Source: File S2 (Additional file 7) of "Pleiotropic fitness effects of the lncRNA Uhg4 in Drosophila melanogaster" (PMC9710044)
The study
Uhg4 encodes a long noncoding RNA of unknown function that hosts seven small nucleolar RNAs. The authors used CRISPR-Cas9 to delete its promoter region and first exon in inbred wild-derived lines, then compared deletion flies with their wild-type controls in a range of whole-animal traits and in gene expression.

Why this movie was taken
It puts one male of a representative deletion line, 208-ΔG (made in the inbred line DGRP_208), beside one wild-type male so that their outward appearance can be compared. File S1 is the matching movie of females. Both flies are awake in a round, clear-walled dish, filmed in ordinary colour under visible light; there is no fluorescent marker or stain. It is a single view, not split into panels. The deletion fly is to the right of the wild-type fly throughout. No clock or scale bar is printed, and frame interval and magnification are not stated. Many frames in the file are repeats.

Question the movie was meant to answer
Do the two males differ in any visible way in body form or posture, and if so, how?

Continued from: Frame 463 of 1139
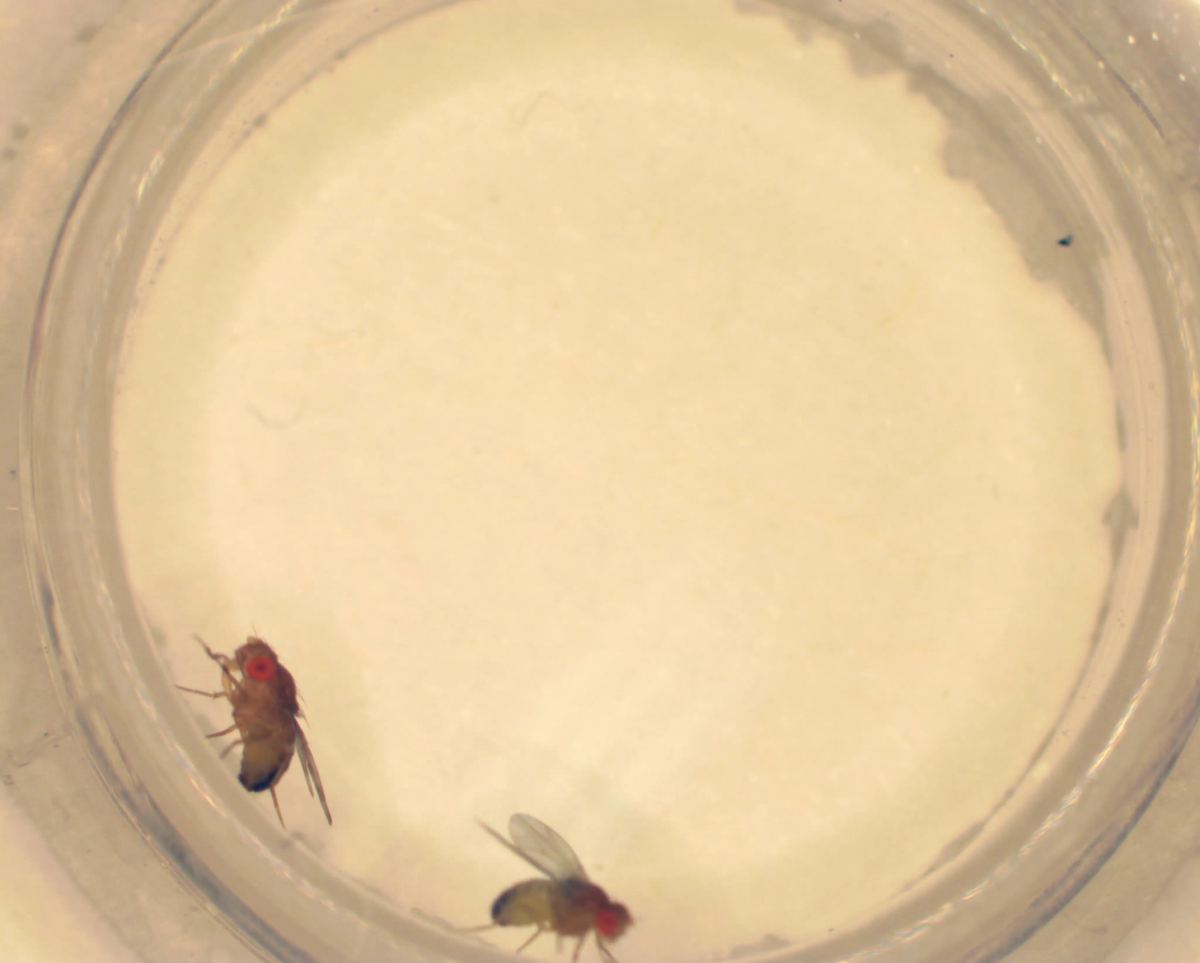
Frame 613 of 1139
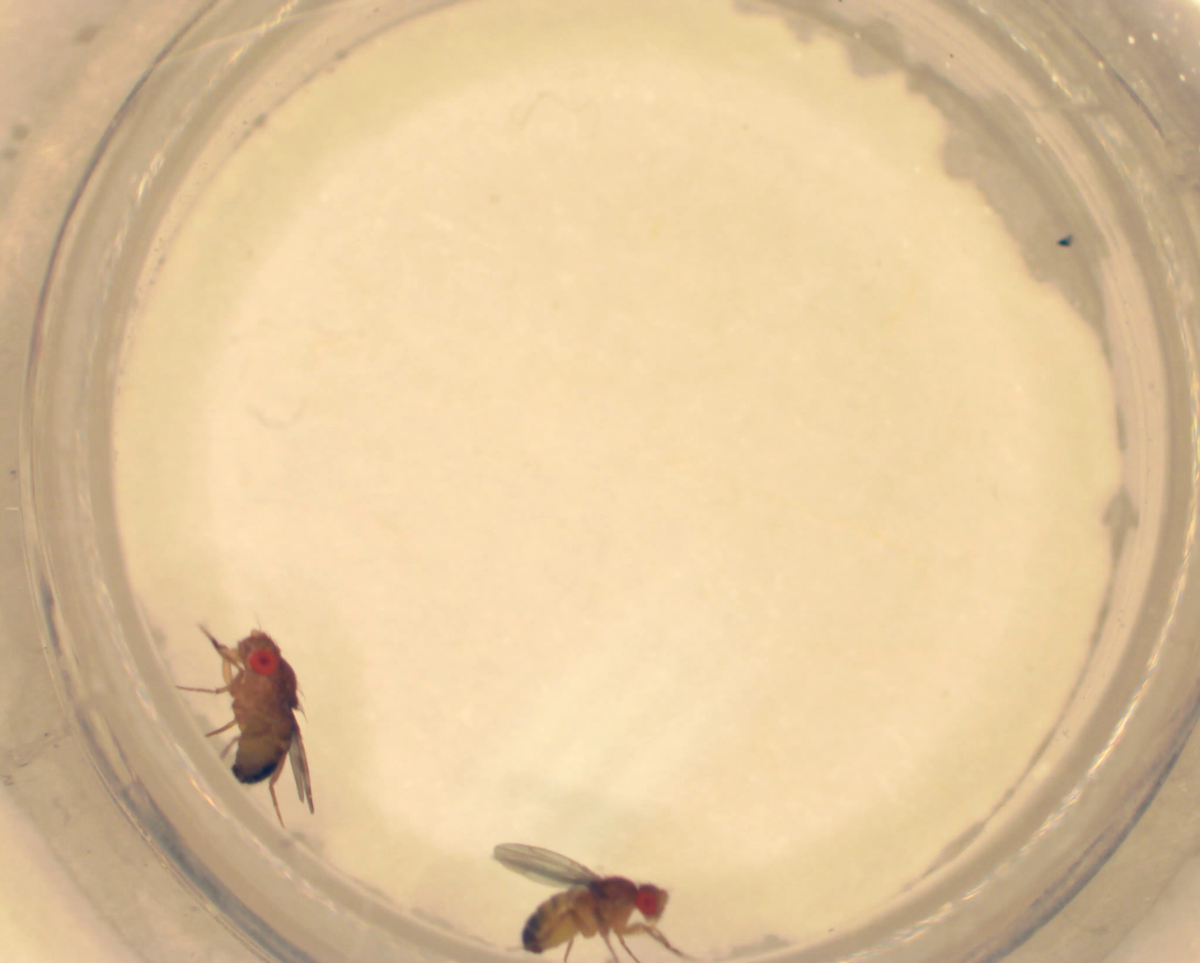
The 208-ΔG male stops walking and lifts his front end, yet his wings still do not come to rest on his back. Early in the interval he goes from head-down to head-up, and the wings tilt with him, keeping a wide gap above the abdomen. The two blades now nearly overlap in side view, probably because he has also rolled or turned slightly, though a small hinge movement remains possible. They then hold almost still while his forelegs shift below and ahead of his head, probably in rubbing or grooming. Quiet standing with foreleg activity, far from the other male, again fits an altered resting position better than a display.

The wild-type male continues grooming: his forelegs lower, sweep up beside and over his head, then extend together in front. His wings trail at a narrower angle to the abdomen throughout. Both males can therefore drive foreleg movements while wing posture differs, but the cause in hinge, muscle or nerve remains unresolved.

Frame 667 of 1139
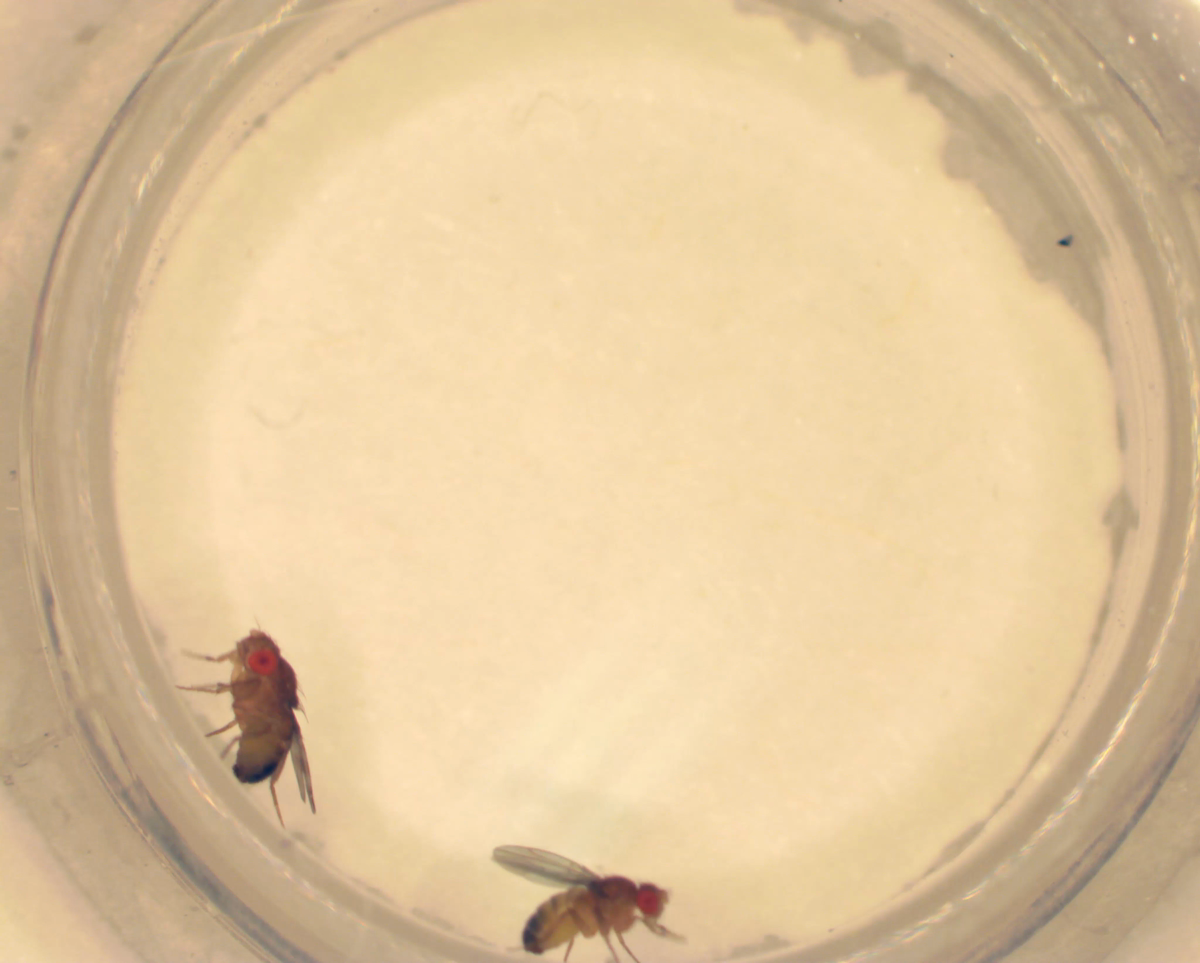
Both males stay planted and cycle their forelegs, while the wings of each hold their own resting angle. The 208-ΔG male's forelegs start lowered ahead of him, rise together in front of his head, drop, then rise and reach forward again, probably alternating leg rubbing with head sweeps. This strengthens the earlier tentative reading of grooming: his foreleg circuits can probably run a repeated, coordinated pattern. His thorax barely moves, so body pitch cannot be hiding a wing movement here, and both blades stay clear of his abdomen with no visible change in angle. That steadiness fits an altered resting position, but a stiff hinge, abnormal flight muscle or sustained steering-muscle drive could each produce it.

The wild-type male brings his extended forelegs down, draws them in against his face, then reaches forward again, with his wings trailing at the same narrow angle. Neither male uses his hind legs on his wings, so wing cleaning does not explain the difference.

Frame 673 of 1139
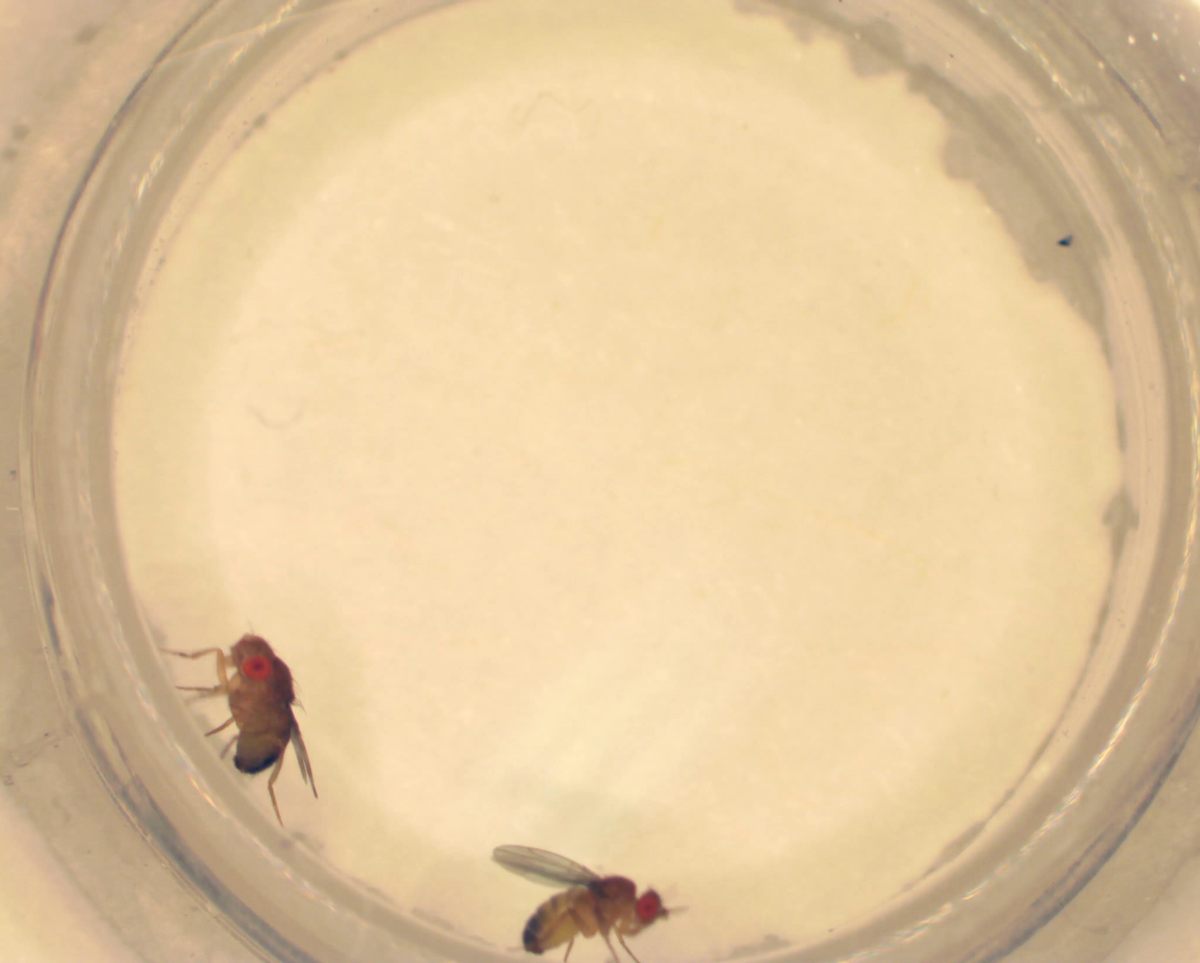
The wild-type male shifts his weight over planted legs, and his wings move with his body without opening. One foreleg bends sharply and reaches toward the dish wall, while his hind foot stays planted and that leg flexes as his trunk tilts. This looks more like a postural adjustment or the start of a step than another head sweep, but the interval is too short to tell. His wings still trail close along the abdomen, so small changes in load and body angle do not disturb his resting position.

The 208-ΔG male dips his head slightly as his forelegs rise from below to meet in front of his face, probably another turn of the grooming cycle. His thorax and wings barely move, so head and foreleg motor activity again proceeds without wing closure. This adds to the evidence for a stable, altered wing posture, without identifying its cause.

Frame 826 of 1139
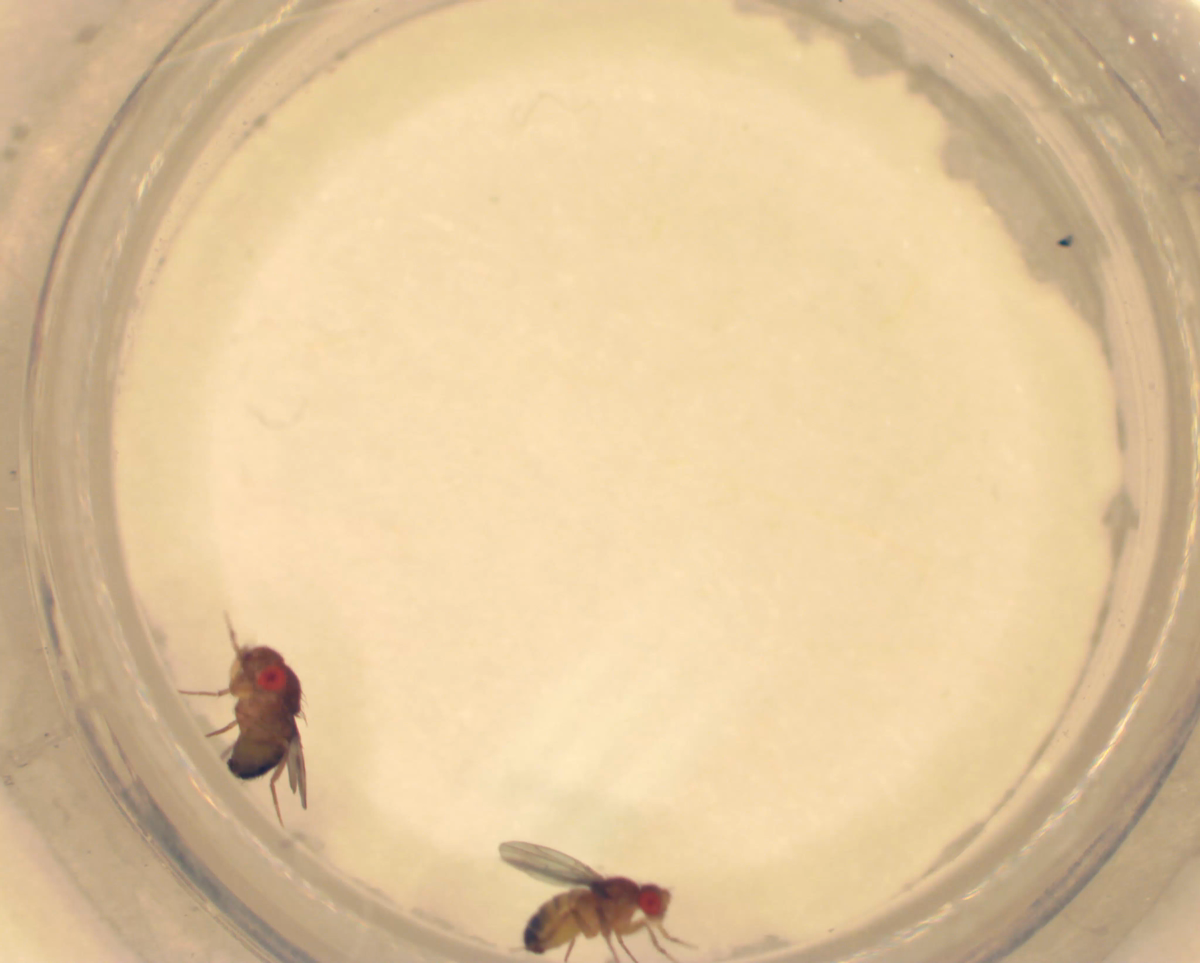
The 208-ΔG male's wings move on their own for the first time: they part while his body stays fixed, so his hinge is not rigidly locked. With forelegs lowered and thorax, abdomen and supporting legs unmoved, one wing swings down toward the abdomen and the other turns to show more of its face. They then draw almost back into line. A smaller parting follows as he lifts his forelegs to his face, and afterwards the tips stay very slightly apart. Body roll cannot explain movement of the wings over a still thorax, so steering muscles or thoracic deformation probably drove it. Even so, neither wing comes to rest over the abdomen. This favours a faulty resting position, from muscle, hinge mechanics or motor control, over a frozen joint.

He probably keeps grooming: his forelegs rise to his face twice, with the head dipping, and end lowered in front.

The wild-type male swings his forelegs up past his head, extends them forward, draws them in against his face, then raises one again. His hind foot stays planted and no step follows, so the sharply bent foreleg in the last note was more likely part of grooming than the start of a step. His two wing blades now show slightly apart, but both still trail close behind the abdomen as he turns a little.

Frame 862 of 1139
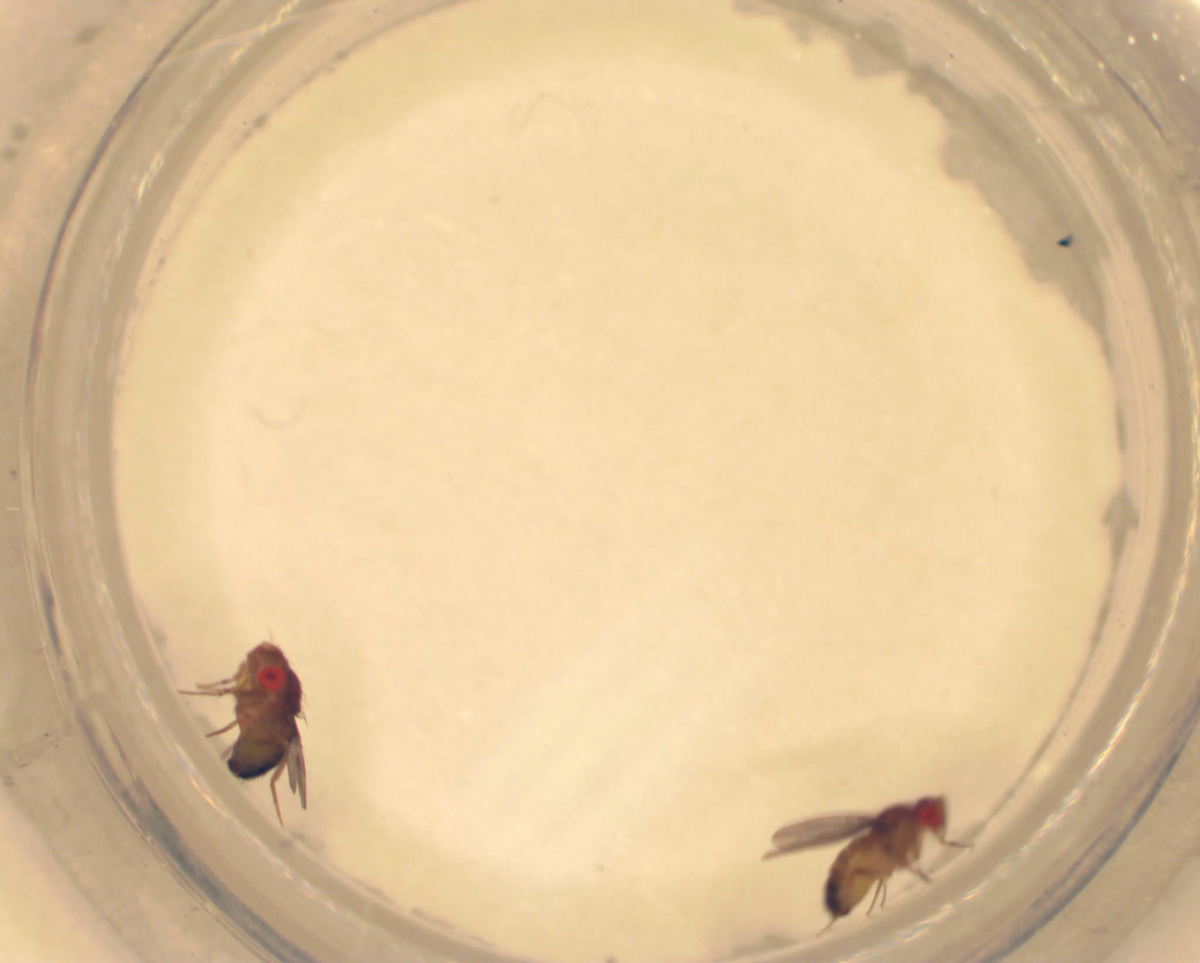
The 208-ΔG male switches from foreleg activity to a longer walk, and his wings still do not fold. He stays in place briefly, then moves steadily along the dish edge, away from the wild-type male, covering about two body lengths. His body tilts progressively head-up as he follows the curved wall, and the wings swing round in the same direction by a roughly similar amount, so most of their change comes from the thorax carrying them. A wide gap remains above the abdomen. The two blades separate slightly as he turns, probably from a change in view, though a small hinge movement is possible. Walking circuits thus sustain forward progress while the wing posture persists, which fits a fault limited to the hinge, flight muscles or their control. Walking does not test flight.

The wild-type male stays planted, drawing his forelegs back from over his head and holding them forward, probably still grooming. His wings keep their narrow angle to the abdomen.

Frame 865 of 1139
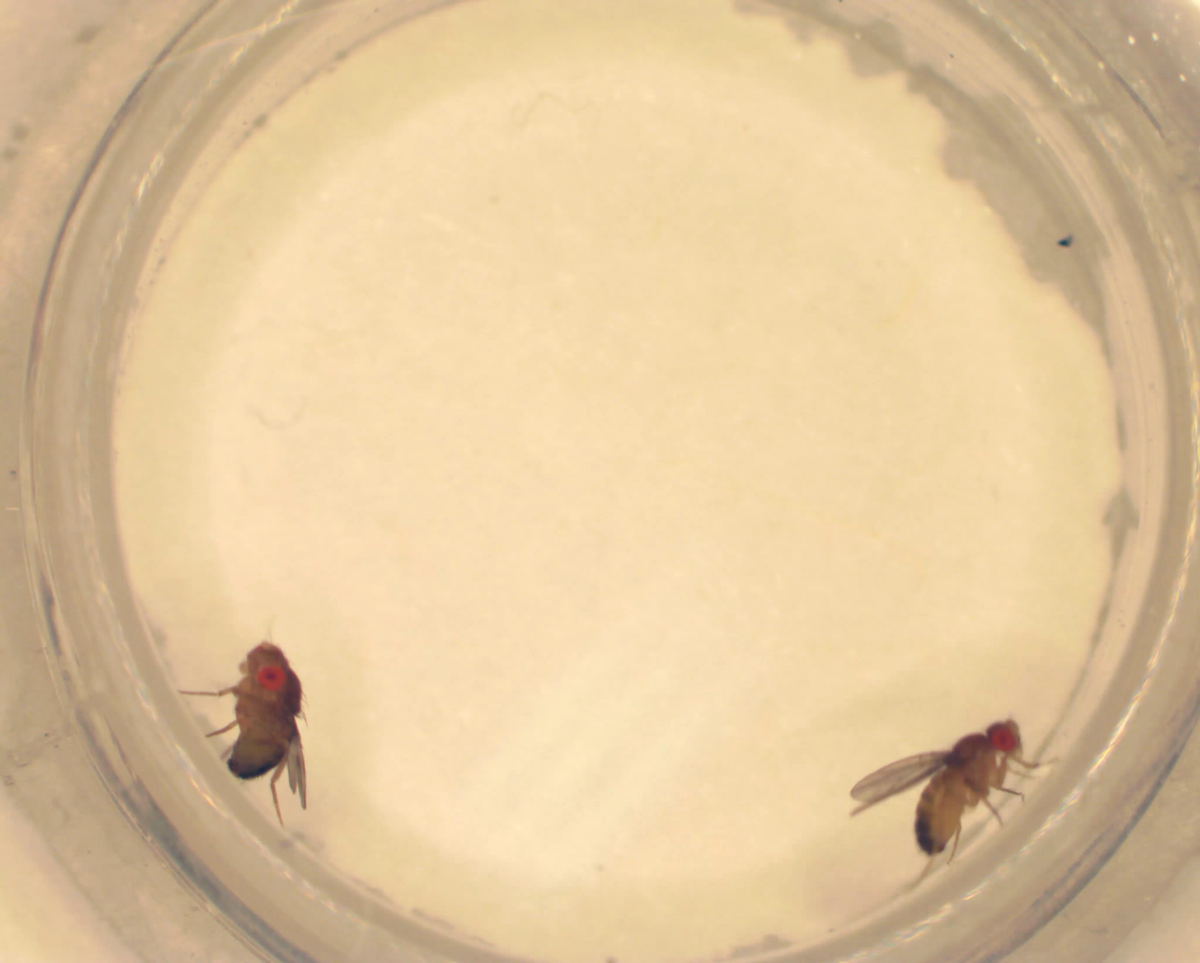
The 208-ΔG male is still walking, and his wings stay out as he follows the curve of the dish. He advances about three quarters of a body length along the edge, with forelegs reaching ahead and a hind leg extended behind him, a stance of stepping and not of rest. As he follows the curved wall his body tilts further head-up, and his wings rotate by roughly the same amount. The thorax therefore probably carries them, with little independent movement at the hinge. The gap between wings and abdomen persists, although the other male is now far behind him and offers no obvious reason to hold them out. This fits an altered resting position but does not separate a hinge, flight-muscle or neural cause.

The wild-type male draws in or overlaps one extended foreleg with the other, probably still grooming. His wings keep their narrow resting angle, and he shows no visible response to his neighbour.

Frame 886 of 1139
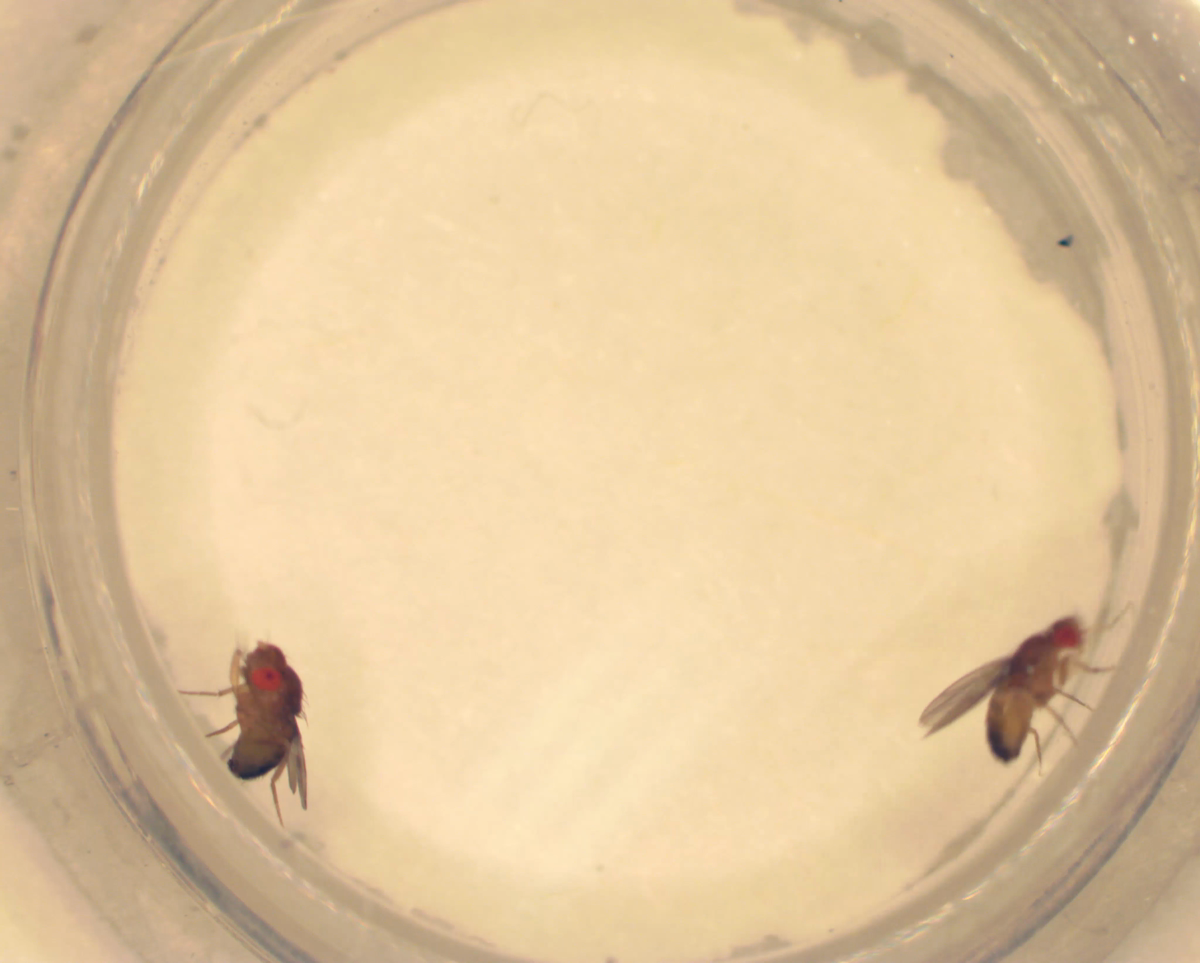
The 208-ΔG male keeps walking along the dish edge but slows, and his wings remain out. He gains ground in every new image, by shorter and shorter steps, covering a little under a body length in all. His forelegs reach ahead in turn while other legs stay on the wall, so his leg circuits probably keep ordinary stepping going while changing its pace. As he follows the curve his body tilts slightly further head-up and the wings swing the same way, still clear of the abdomen. The thorax probably carries them, though a small hinge movement cannot be excluded. Slowing thus leaves the wing posture in place, without identifying a hinge, flight-muscle or neural cause.

The wild-type male bends a foreleg up beside his head and shifts it there, probably still grooming. His planted hind leg and close-trailing wings hardly move.

